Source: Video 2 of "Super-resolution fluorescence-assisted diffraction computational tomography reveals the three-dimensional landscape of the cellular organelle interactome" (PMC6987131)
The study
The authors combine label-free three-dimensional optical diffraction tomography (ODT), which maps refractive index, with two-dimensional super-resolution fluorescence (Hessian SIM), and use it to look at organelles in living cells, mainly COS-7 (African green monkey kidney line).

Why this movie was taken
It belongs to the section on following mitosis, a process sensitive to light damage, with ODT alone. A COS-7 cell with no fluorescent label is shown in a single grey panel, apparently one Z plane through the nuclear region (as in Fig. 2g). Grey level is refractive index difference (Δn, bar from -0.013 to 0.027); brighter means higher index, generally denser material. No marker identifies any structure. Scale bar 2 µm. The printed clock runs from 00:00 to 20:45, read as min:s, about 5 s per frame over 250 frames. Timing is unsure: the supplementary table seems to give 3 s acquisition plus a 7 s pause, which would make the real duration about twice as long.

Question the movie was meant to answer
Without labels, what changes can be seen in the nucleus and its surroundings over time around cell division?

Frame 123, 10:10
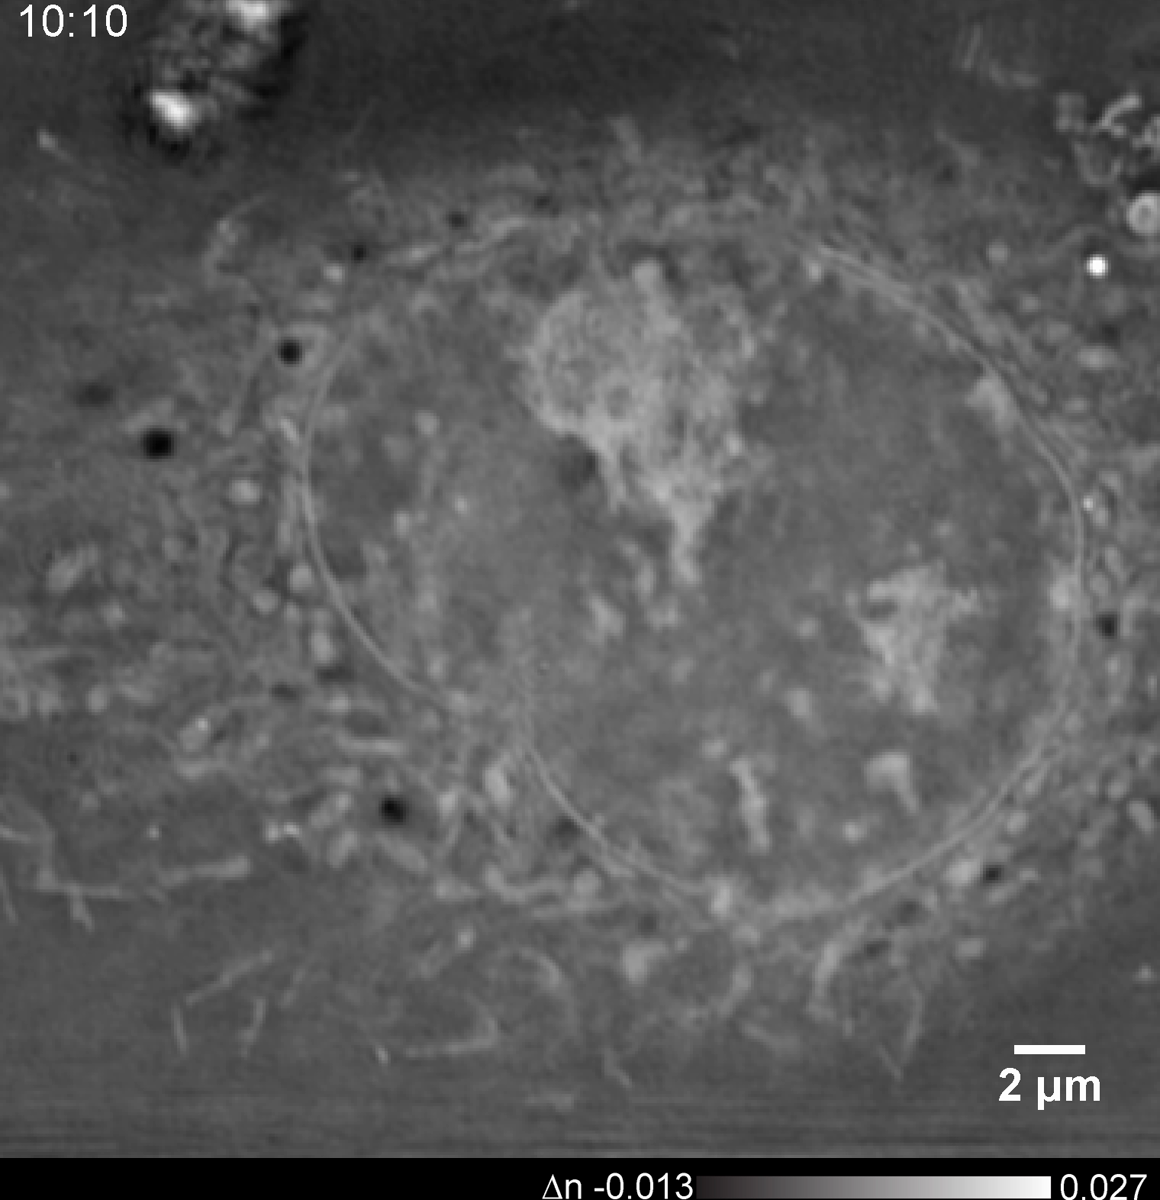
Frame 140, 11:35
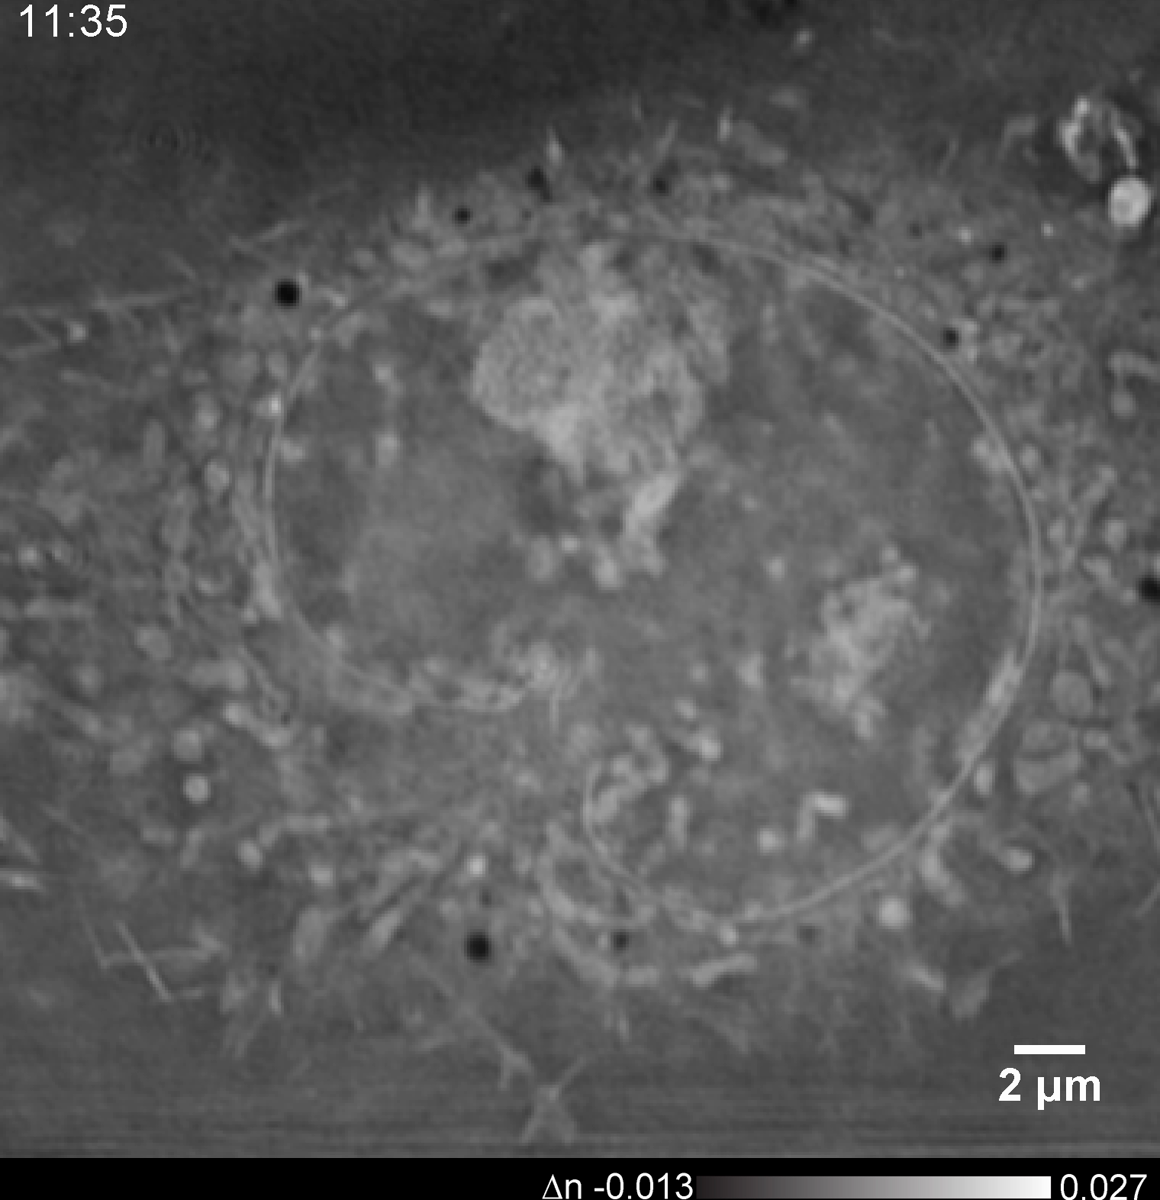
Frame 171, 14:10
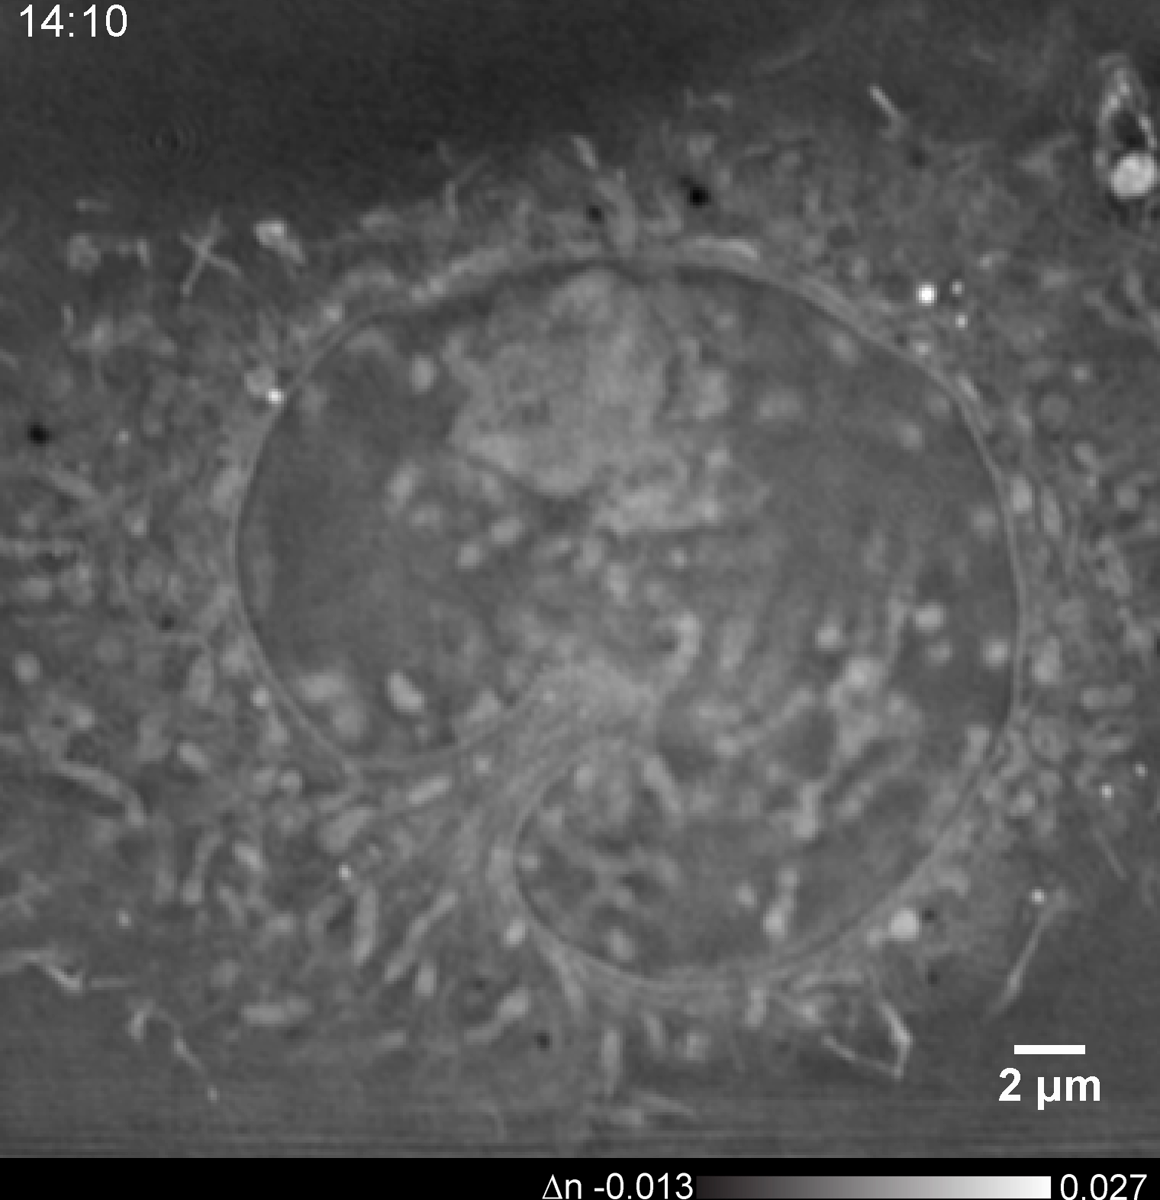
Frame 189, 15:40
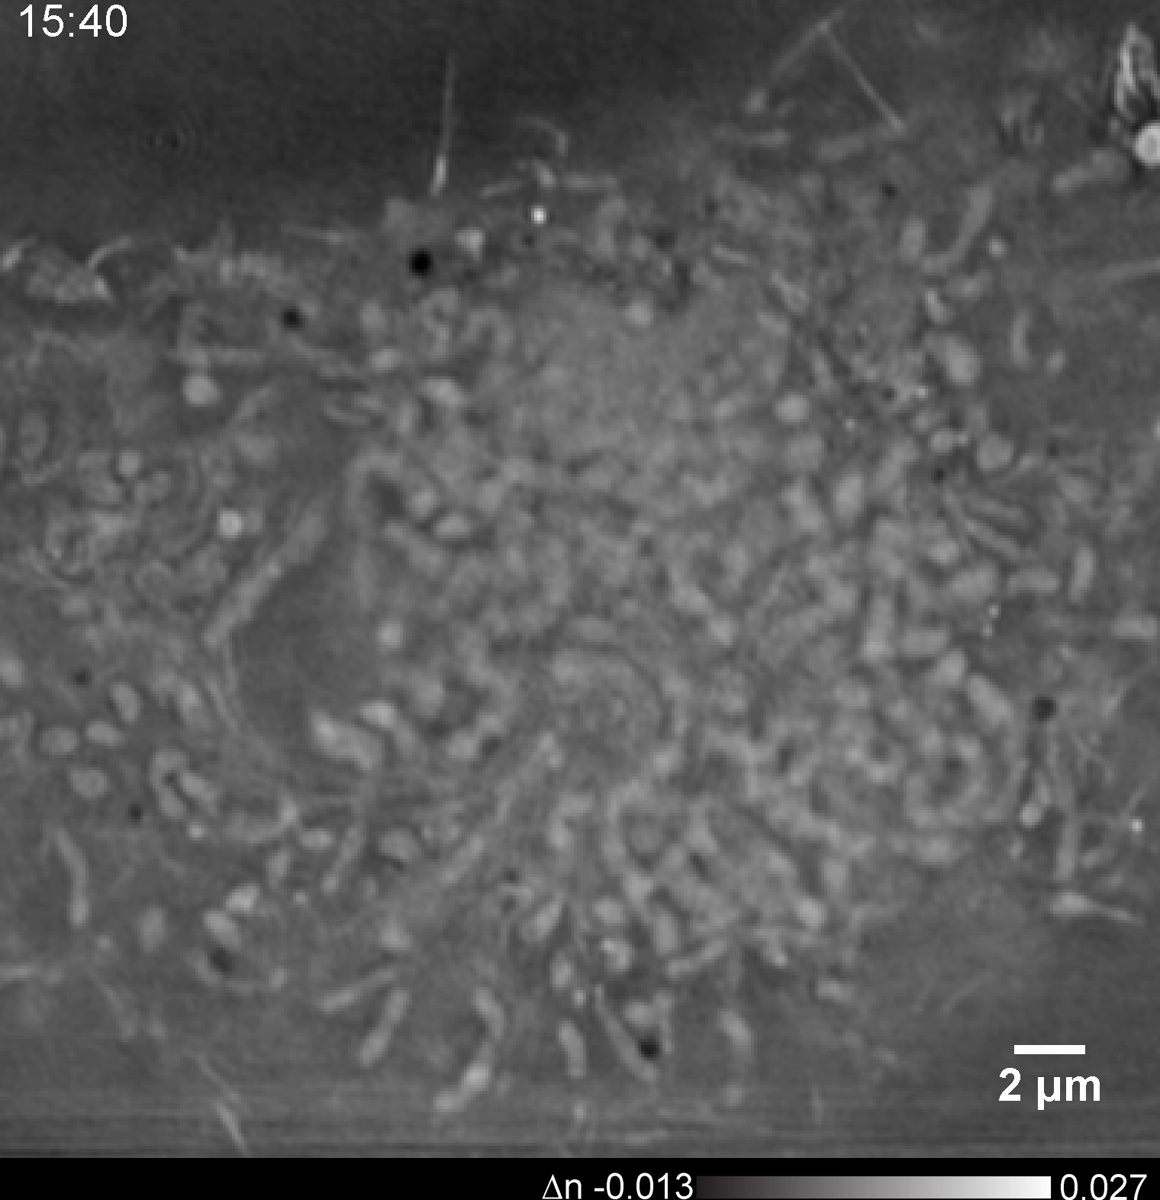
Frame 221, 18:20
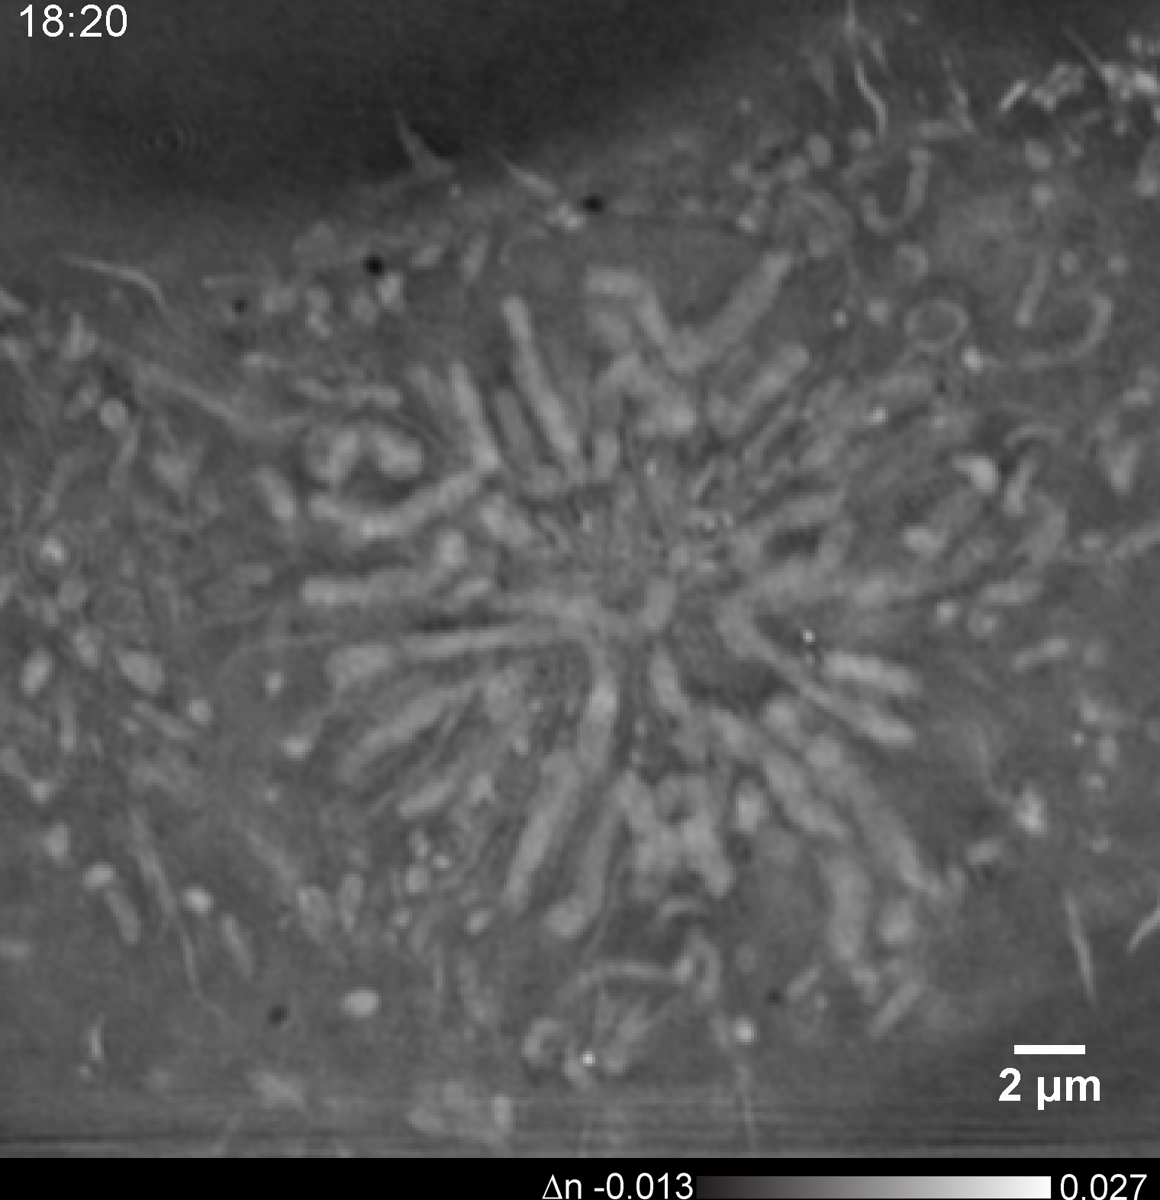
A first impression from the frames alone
The envelope first opens on the side away from the deep infolding, and the infolded part outlasts it. Seen: a fold over 5 µm deep filled with fibres faces the lower-left cytoplasm at 14:10. At 14:35–14:45 the lower-right rim is missing and ends in a curled free edge, while the fold lips and left arc are still sharp. At 15:20–15:40 the left arc is still recognisable after the right side has gone. Established: microtubules and dynein fold the prophase envelope and help tear it, and tears can open away from the centrosomes where the sheet is stretched. Inference: the fold pulls membrane and lamina in and the far side fails first, so local weakening of the lamina need not occur at the fold. Label-free timing of where tension breaks the envelope would be useful.

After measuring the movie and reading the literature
Nuclear envelope tears away from its deep fold
In one dividing monkey cell filmed without labels (1 of 1 cell, one plane), a fibre-filled fold pushes into the nucleus and the nuclear envelope is then first seen to rip open roughly a quarter-turn away, an event the source paper itself describes.

What is missing comes first. This is 1 breakdown in 1 cell in one plane, with no label for tubulin, lamin or dynein. Repetition cannot be tested: none of three other movies opened shows an envelope breaking down. Cause is therefore untested.

What is seen: as this COS-7 cell enters mitosis, a fold grows into the lower-left side of its nucleus. It is open by about frame 118-124 and later fills with fibres. It is about 8 µm deep. The right rim is continuous in frame 175; one frame later about 11 µm of it is gone, leaving a sharp end that curls inward. On the right the rim score averages 3.23 before and 0.28 after, while the left arc does not fall and can be followed to about frame 184-187. The single step is only slightly larger than the largest earlier fluctuation (3.97 against 3.21), but the loss persists. Focus and drift do not explain it.

Several measurements go against the first reading. The gap is 93-113 degrees from the fold, not opposite it, and the true antipode still carries envelope at first. The right lip of the fold is a remnant by 179, so only the left lip and arc outlast the tear. The outline's outward movement on the right before the tear, which looked like local stretch, is mostly translation of the nuclear outline. Grey level just inside the rim falls over the 90 s before the tear, which may be chromatin withdrawing or an earlier leak. The fold tip is not resolved, so an earlier hole there or at another depth is not excluded.

The most likely cause is the ordinary one, microtubule- and dynein-driven tearing (about 55%), because fibres fill the fold, the edge is sharp, and later papers cite this mechanism in mammalian cells. An earlier unseen opening (about 25%) and local weakening of the lamina (about 15%) remain. The movie cannot tell whether tension from the fold chose the site.

The source paper reports the event: its text says the membrane disintegrated 'at the region opposite to the initial invaginated site', and Fig. 2g marks fold and rupture edges. Figure S11 shows a different, arrested cell. Fig. 2g also shows that the interval is 10 s and the printed movie clock runs at half real time. What is left as new is an angle, a gap size, a clock correction, and a caution about the word 'opposite'.

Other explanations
(1) Earlier opening or leak at the fold tip or another depth, with the right gap a later spread: about 25%. For: unresolved tip, one plane, and grey level near the rim falling over frames 166-175. Against: the fall also fits chromatin withdrawing from the rim, and the measure was not calibrated on a known leak. (2) Local biochemical weakening of lamina or pores on the right, without a role for the fold: about 15%; nothing here excludes it. (3) Rim leaving the plane by focus or tilt: under 5%; left rim, focus and drift are unchanged at 176 and a free edge is seen. (4) A second pulling site: the upper-right rim turns concave from about frame 170-172, next to the upper end of the gap. No pole is visible; this is a variant of the main account, not a separate share.

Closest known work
Nearest opened: PMC6987131 (text passages, Fig. 2): same cell, same statement; left as new are only an angle of 93-113 degrees, a gap of about 11 µm, and a clock correction. PMC10338514 (passages opened): summarises Beaudouin 2002 as centrosomal microtubules tensing the envelope and tearing it; studies inward prophase fluctuations, not tear position. PMC8014196 (passages opened): review; dynein-driven pulling makes holes and clears membrane. PMC7028370 (passages opened): microtubule tearing in somatic cells contrasted with actin-driven rupture in starfish oocytes. PMC5974750 (abstract only): envelope torn by a dynein-driven, microtubule-dependent mechanism. Beaudouin 2002 (Cell 108:83) and Salina 2002 (Cell 108:97): not found in the open collection and not opened; that the first gap forms at the site of greatest tension is recalled from memory, a lead only.

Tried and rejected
Splice, duplicate, drift or focus jump at 176: rejected. Tilt out of plane: rejected as the main account, since the left rim is unchanged. My earlier claim of a roughly 1 µm outward bulge before the tear: withdrawn, since translation explains most of it. My earlier claim of no pre-tear change inside the nucleus, from fixed boxes in a check: withdrawn; the upper-right box in that call already fell (90.9 at 170 to 80.5 at 175), and bands that follow the rim fall too. Automatic rim scores are weak at 80-140 degrees even where rim is visible by eye, so those sectors were not used. After the tear the path follows other edges, so scores in opened sectors are upper bounds. Repetition in Videos 1, 9 and 28: not testable.

